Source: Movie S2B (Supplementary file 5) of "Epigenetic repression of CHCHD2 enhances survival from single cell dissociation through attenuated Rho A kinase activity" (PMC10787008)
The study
The authors culture human embryonic stem cells (H9 line) and ask what CHCHD2, a protein found in mitochondria and nucleus, does in these cells during routine culture and under stress. They made a knockout line by using CRISPR/Cas9 to remove exon 3 of CHCHD2 from both alleles of early-passage H9 cells.

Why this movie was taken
It is part of the basic description of the knockout line, paired with a matching movie of wild-type cells. It shows CHCHD2 knockout cells, listed as live images of cell growth, with no drug treatment mentioned. Images are transmitted light (bright field), greyscale, with no fluorescent marker; probably taken on a JuLI-stage automated live-cell imager. Single panel, one field, with black bars at the sides. No clock or scale bar is visible in the supplied frames; the accompanying growth curve covers 72 h, but the movie's interval and duration are not stated.

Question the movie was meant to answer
How do CHCHD2 knockout cells grow in culture over time, for comparison with wild type?

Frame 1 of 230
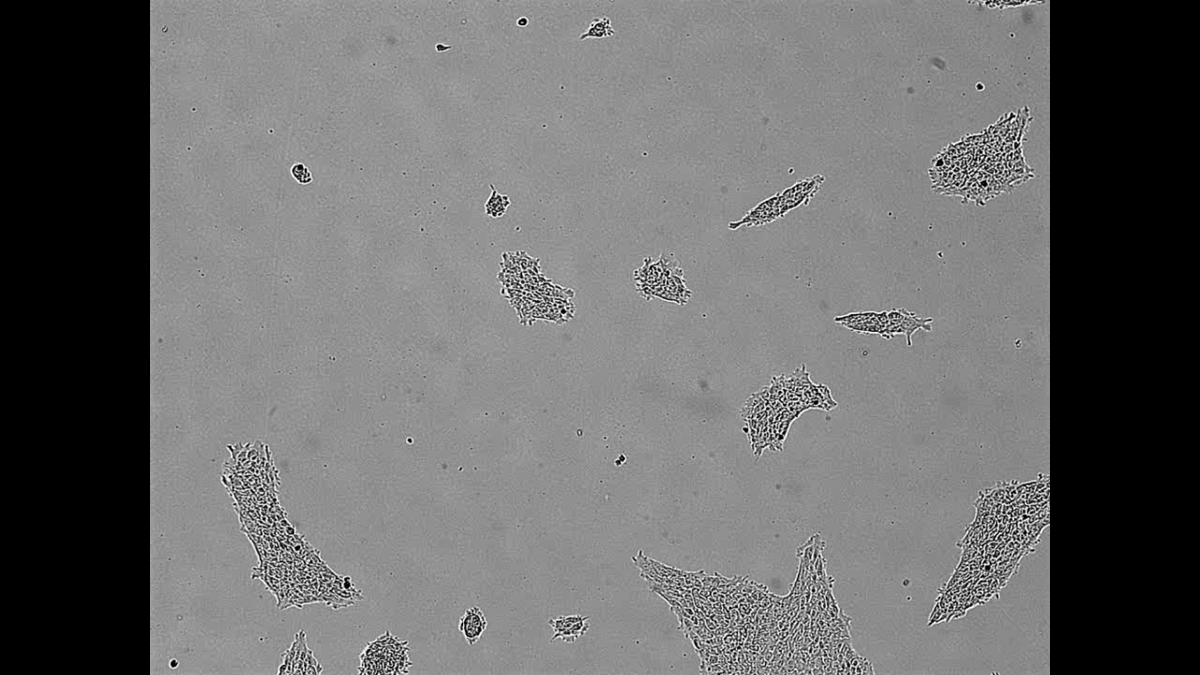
Human embryonic stem cells live as epithelial colonies: E-cadherin junctions hold neighbours together, integrins anchor them to the coated dish, and actomyosin balances spreading against contraction. In other work, these cells divide quickly with a short G1, lean heavily on glycolysis, and survive poorly when isolated. CHCHD2 is known from other systems to support respiration and cristae organisation in mitochondria, restrain apoptosis there, and act in the nucleus on genes such as the oxidase subunit COX4I2. This line lacks exon 3 on both alleles, so the movie asks how well colonies expand without the protein: through division, cell survival, spreading and merging.

The knockout cells have already attached and formed cohesive colonies, ranging from clusters of a few cells to sheets of probably hundreds, with most of the substrate still free for growth. Edge cells extend short protrusions around most colonies, while two colonies are drawn into spindles and another has a smooth concave margin between pointed corners, probably because contractile tension spans its adhesion sites. A few compact, dark cells sit in or on the colonies; they could be mitotic or dying, and one frame cannot decide. Loss of CHCHD2 therefore still permits attachment and colony cohesion, but growth rate, and any difference from wild type, cannot yet be judged.

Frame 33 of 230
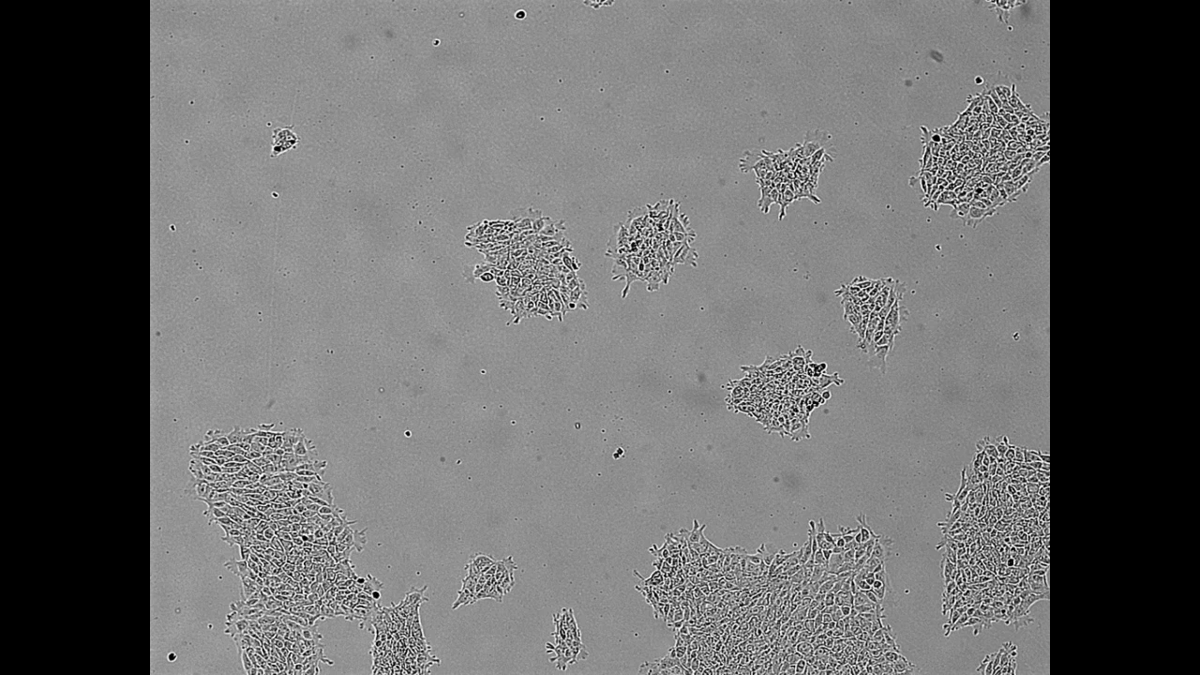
The colonies are expanding mainly by spreading and fusing. Margin cells have flattened into broad lamellae, probably through Rac/Arp2/3-driven actin assembly and new integrin adhesions, and the covered area has nearly doubled. Growth in area this fast cannot be read as cell number, although division probably contributes.

The two spindle colonies have shortened and broadened, and the concave margin has filled in, as if protrusion around the edge has outweighed the tension that held those shapes. A small cluster drifted to its larger neighbour, touched it and was absorbed, and the long colony joined the one below it. Such fusion fits cadherin junctions forming on contact, so collective motility and adhesion persist without CHCHD2.

Survival is probably uneven: at the formerly concave colony's corner, dark branched bodies appeared between one image and the next, then became compact. Retracting, dying cells would look like this, but so could dead material settling from the medium. Several isolated or edge-associated dark bodies persist unchanged, favouring dead cells over the mitotic ones I had considered. The isolated left-hand cluster started compact and flattened to about one and a half times its footprint, so it spreads too, though less than its neighbours.

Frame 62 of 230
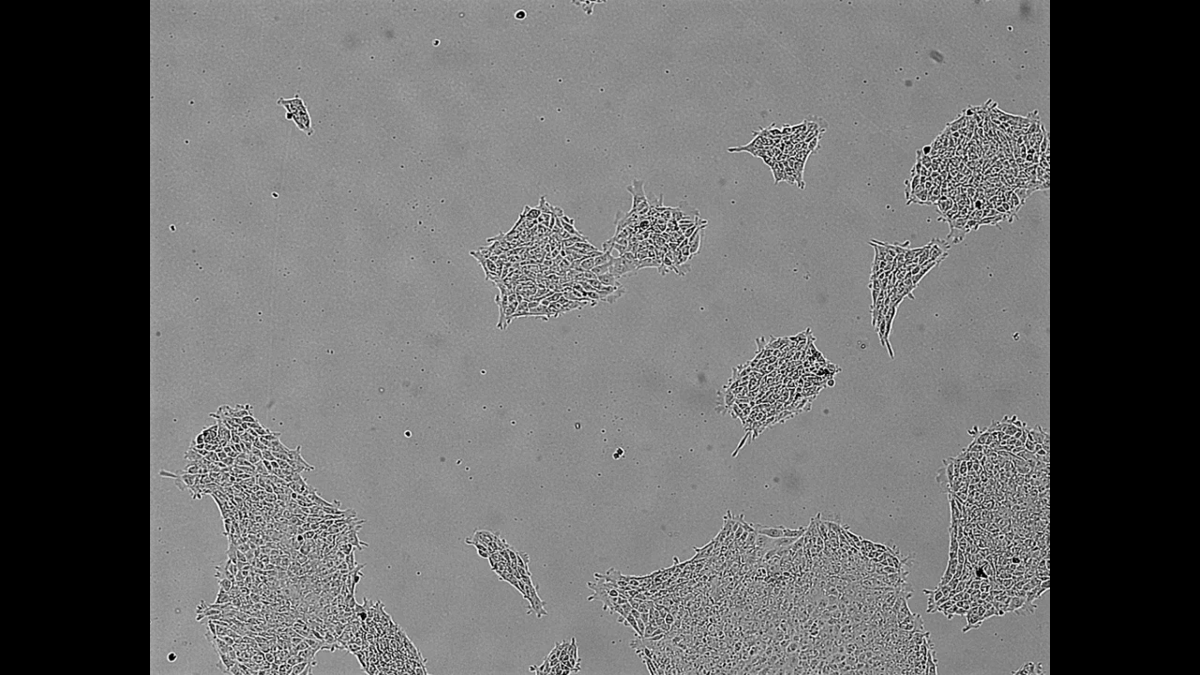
The colonies are now moving as cohesive groups, and their shapes cycle between spreading and contraction. The small upper colony pulled in its lamellae and rounded up, then extended new corners, and the central colony formed a concave margin that later refilled. This corrects my earlier reading of a lasting win for protrusion: Rac-driven spreading and Rho/myosin tension probably alternate.

The wedge-shaped colony polarised most clearly, extending toward the large colony above it while its rear stretched into a thin tail, as if rear adhesions released slowly. Its front now reaches that colony's margin. The two central colonies bridged through edge protrusions and then widened the contact, as expected if cadherin junctions mature there. Chance contact could explain these meetings as well as attraction.

The large colonies spread further and their interiors look more tightly packed, consistent with division plus crowding, though I cannot identify clear divisions. A new dark clump in the right-hand sheet probably marks cell death; the isolated cluster remains motile but small.

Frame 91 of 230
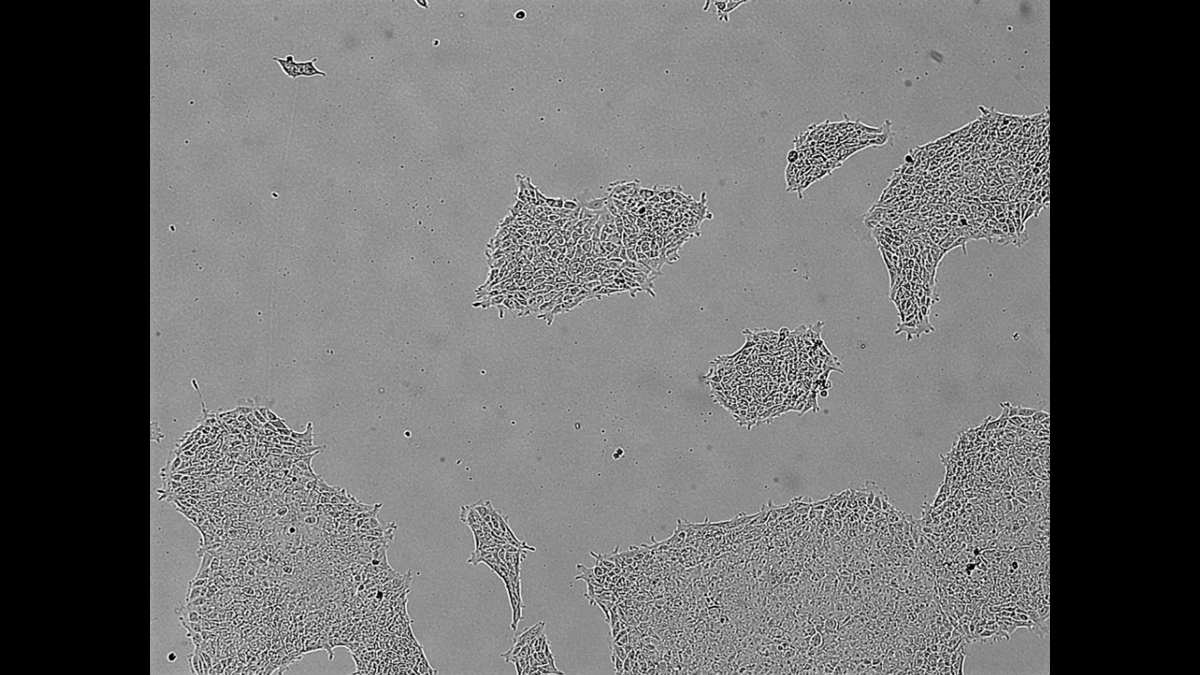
Fusion now dominates: separate colonies are becoming continuous epithelium. The wedge colony first held its large neighbour by a narrow neck, then the contact broadened until their cells formed one sheet, with the wedge as a blunt projection. The two big lower sheets also met and sealed along a long front. Such widening fits cadherin junctions spreading along the interface while actomyosin straightens the shared margin, and the knockout cells manage it without CHCHD2.

The central pair corrects my account of steadily widening contact: the smaller partner rounded up, leaving only a thin bridge, before it respread and merged. Adhesion there evidently withstood the contraction.

The small upper colony pulled in its tail, and a dark clump appeared at that corner, then a rounded body that remained attached; probably a cell died there. Its opposite end now extends a lamella toward the large sheet.

The isolated cluster still moves and changes shape without clear growth. Fusion redistributes existing cells, so it says little about proliferation.

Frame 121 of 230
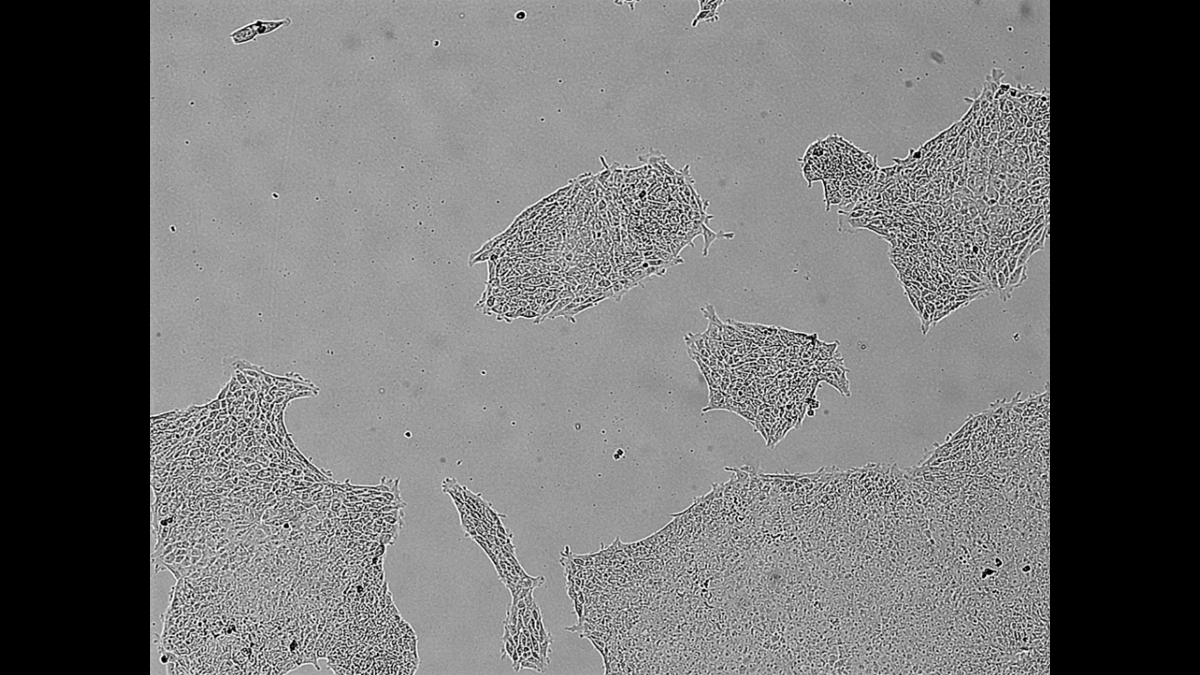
Fused colonies are now remodelling into compact, smooth-edged sheets while new contacts keep forming. In the central pair, the notch at the old junction filled in and the outline became a nearly continuous oval. The wedge broadened at its base until the angle with its neighbour largely disappeared, and the lower sheets erased much of the dip at their seam. Cells probably rearrange there while actomyosin tension along the margin straightens concave edges.

The small upper colony withdrew the lamella I described and rounded up; only later did it meet a protruding corner of the large sheet and form a neck, so that earlier lamella did not make the lasting bond. The spindle colony joined the cluster below it end to end.

Interiors of the large sheets look finer and more crowded, which favours continuing division, though compaction could contribute. New dark clumps in the left sheet probably mark dying cells, yet the epithelium around them stays intact. The isolated cluster migrated away, compacted and re-elongated, still without clear growth.

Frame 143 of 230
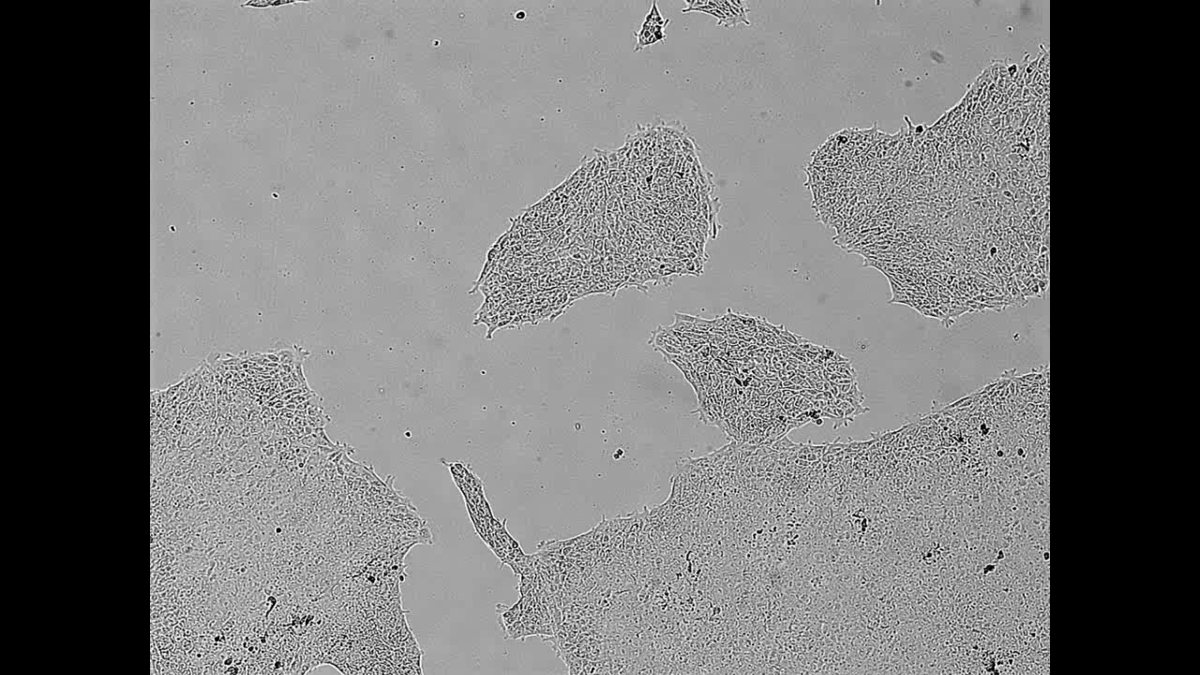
The knockout cells are joining more colonies into continuous epithelium. The lower central colony kept its pointed corner nearly in place while the large sheet's margin bulged up to meet it; a narrow neck formed, then widened steadily between concave flanks, as expected if cadherin junctions spread along the contact and tension pulls in the free edges beside it. The spindle chain touched the same sheet at its junction, and its lower cluster was then absorbed, leaving the spindle as a projecting arm. The small upper colony's neck filled early, and it is now a rounded lobe of the right-hand sheet.

The left sheet filled its deep notch, and the culture now covers about half the field. The central oval, still separate, enlarged by roughly a sixth. That strengthens the case for division, although flattening could contribute; cells in the dense interiors are not resolved well enough to judge their size.

Dark clumps became more numerous in the large sheets and appeared inside the lower central colony, probably dying or extruded cells. Crowding could explain this. Similar bodies sit in the growing sheets of the companion movie, probably the wild type, so their presence alone cannot be attributed to CHCHD2 loss.

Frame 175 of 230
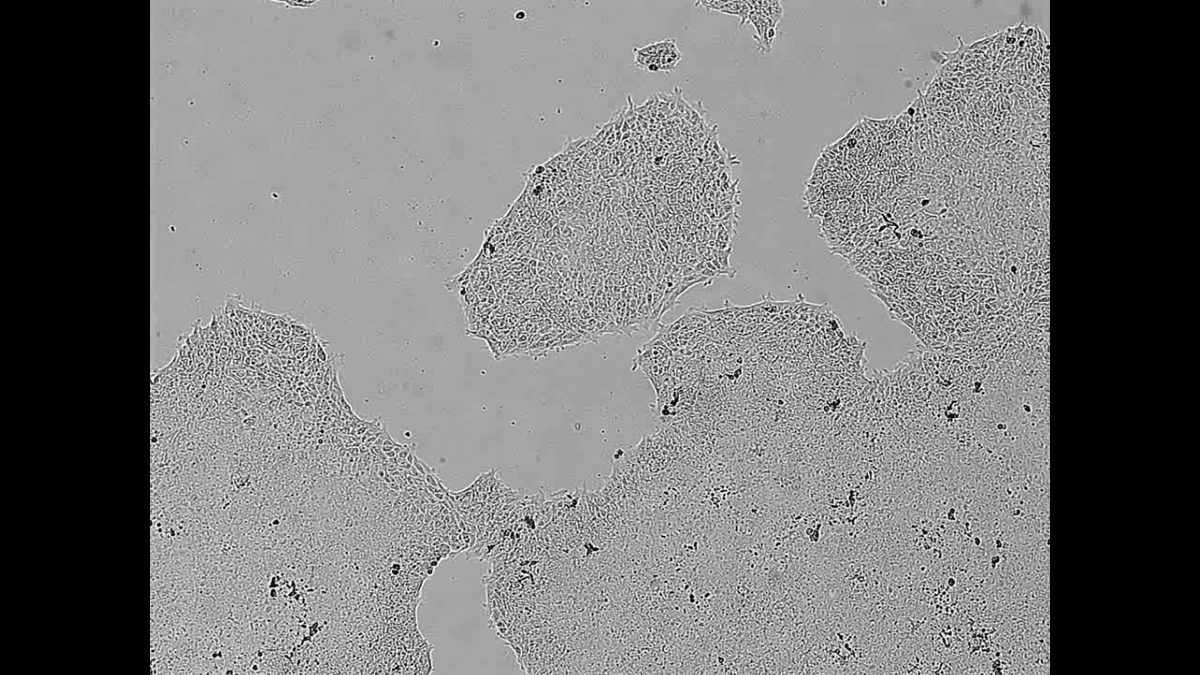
The knockout colonies are now closing gaps between sheets, so most of the lower culture is one continuous epithelium. The lower central colony made a second contact with the large sheet beside its neck, briefly trapping a small opening that then closed, probably by margin protrusion and actomyosin tension as junctions joined; the colony is now a broad dome. The left sheet's corner met the spindle near its base, turning it into a bridge between sheets. The spindle's free tip then shortened into the bridge. The right-hand sheet also advanced to the lower sheet and sealed along a lengthening seam.

The central oval colony is more informative about growth: it enlarged by about a third while still separate, so neither fusion nor cells entering from outside explains this, although spreading may add to division. Its lower corner now nearly reaches the dome.

Dark clumps multiplied in the lower sheet, and branched bodies appeared in the right-hand lobe, probably dying or extruded cells. The epithelium stays continuous around them, so expansion apparently outpaces loss. The small isolated cluster has migrated almost out of the field, leaving only a sliver in view, so its growth cannot be judged. A second small cluster, near the oval's upper end, changes shape and has drifted closer to it.

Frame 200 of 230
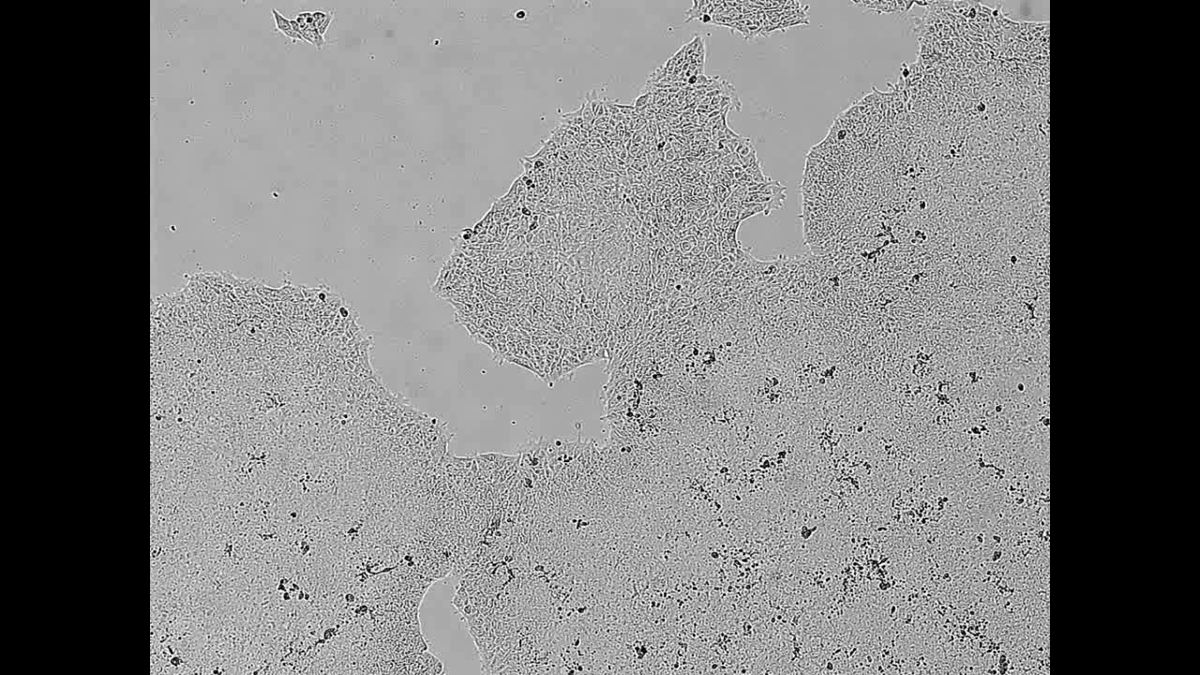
The knockout epithelium is absorbing its last large separate colony. The central oval's lower corner laid a tongue of elongated cells along the dome, and the slit between them zipped shut into a broad junction. Cells there stayed elongated for some time, suggesting stretch as cadherin contacts transmitted tension. The cleft between dome and right-hand sheet closed progressively from its inner end, leaving a smooth-walled bay, probably with actomyosin tension along its rim.

Across that bay, the right-hand lobe extended a corner and then withdrew it, while the oval pushed out a lasting protrusion that has not yet made contact. The small cluster above the oval elongated, joined it and became a pointed projection, so small clusters can end by fusion rather than independent growth. That cluster had itself come from beyond the field, so cells can enter. The isolated cluster, which had stayed partly in view at the field's border, has migrated fully back; it now covers about half as much area again as before it left, so it probably grew.

Dark clumps multiplied in the crowded sheets, probably dead or extruded cells, without opening gaps. The oval's area no longer serves as an independent growth measure.

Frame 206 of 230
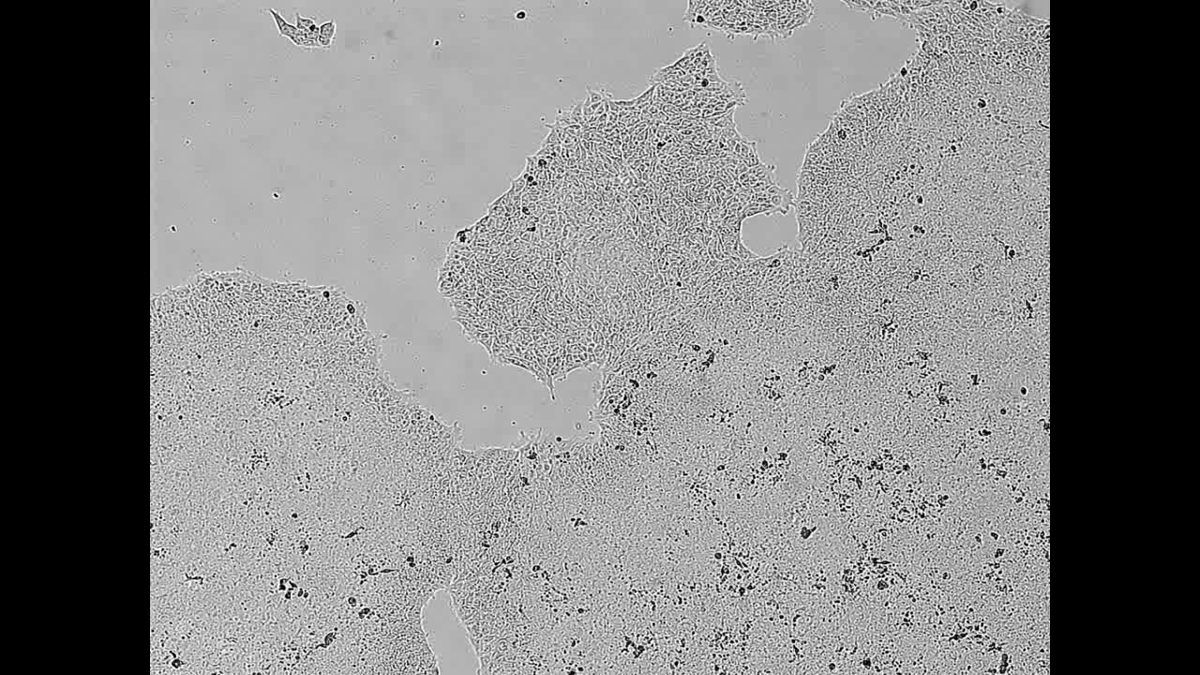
The oval's leading protrusion has now reached the right-hand lobe, so the open bay is becoming an enclosed gap within the knockout epithelium. The oval's tip cells covered most of the last distance, while the lobe's margin bulged slightly to meet them. The contact is still only a narrow, delicate bridge, probably lamellae touching before cadherin junctions mature, and it could yet retract, as the lobe's earlier corner did. The gap behind it has become rounder and slightly smaller, which fits actomyosin tension around its rim together with cell crawling.

The long gap between the lower sheets also shortened at its upper end and lost its angular corner, which suggests closure from the end where the rim is most curved. The oval's lower corner drew out a thin process into the free space without reaching another sheet, and the former small cluster's pointed projection broadened. The isolated cluster changed shape without clear growth. The dark clumps changed little.

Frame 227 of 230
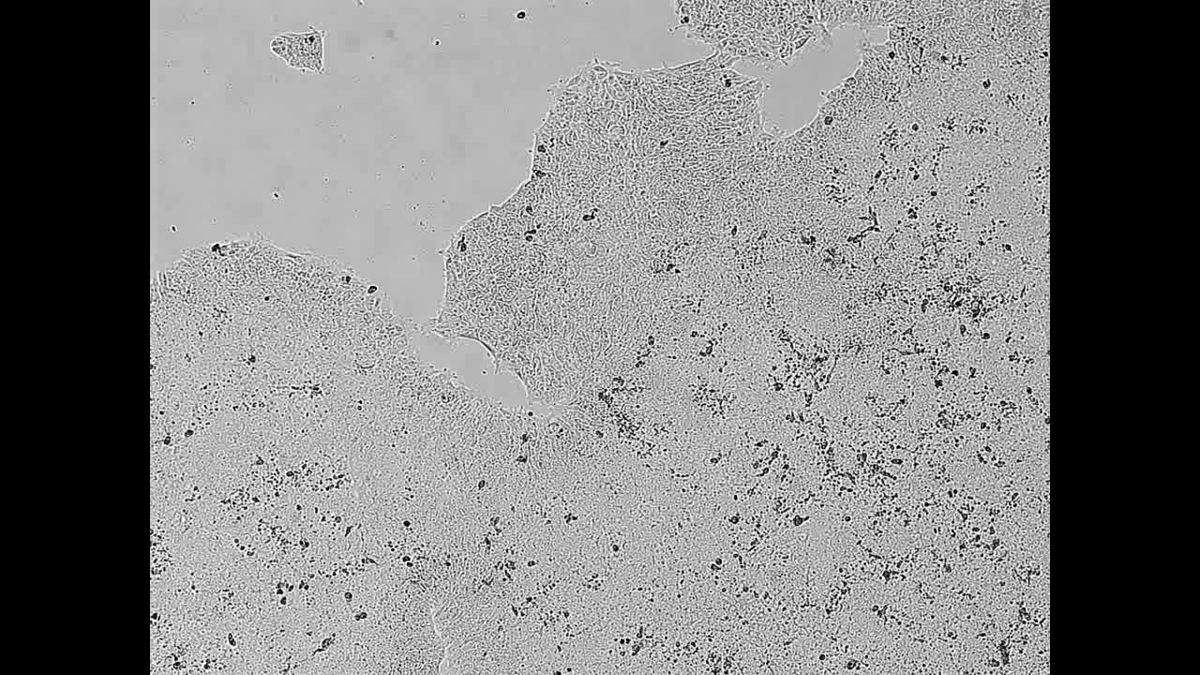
The knockout epithelium is nearing confluence in this field, closing old gaps while new contacts enclose others. The oval's delicate bridge to the right-hand lobe held: the enclosed gap shrank to a small round hole and then closed, leaving continuous cells, as expected if crawling and rim tension drew the margin inward while cadherin junctions sealed it. The gap between the lower sheets instead narrowed mainly from its sides and collapsed to a thin seam, which weakens my suggestion that it would close from its curved end.

The oval then extended a corner to the left sheet, trapping a lens-shaped gap whose taut, concave edge suggests actomyosin tension between anchored points. The upper colony likewise met the oval and the right-hand sheet.

Dark clumps multiplied sharply in the dense interior; some branched bodies became more granular, consistent with dying cells fragmenting. Crowding or medium depletion could contribute. Dark bodies also accumulate in the companion, probably wild-type, culture as it fills its dish, so density is a sufficient suspect and a CHCHD2 effect is not shown. The isolated cluster compacted from a crescent into a broad patch nearly four times its footprint at the start, so it has grown, probably by division.

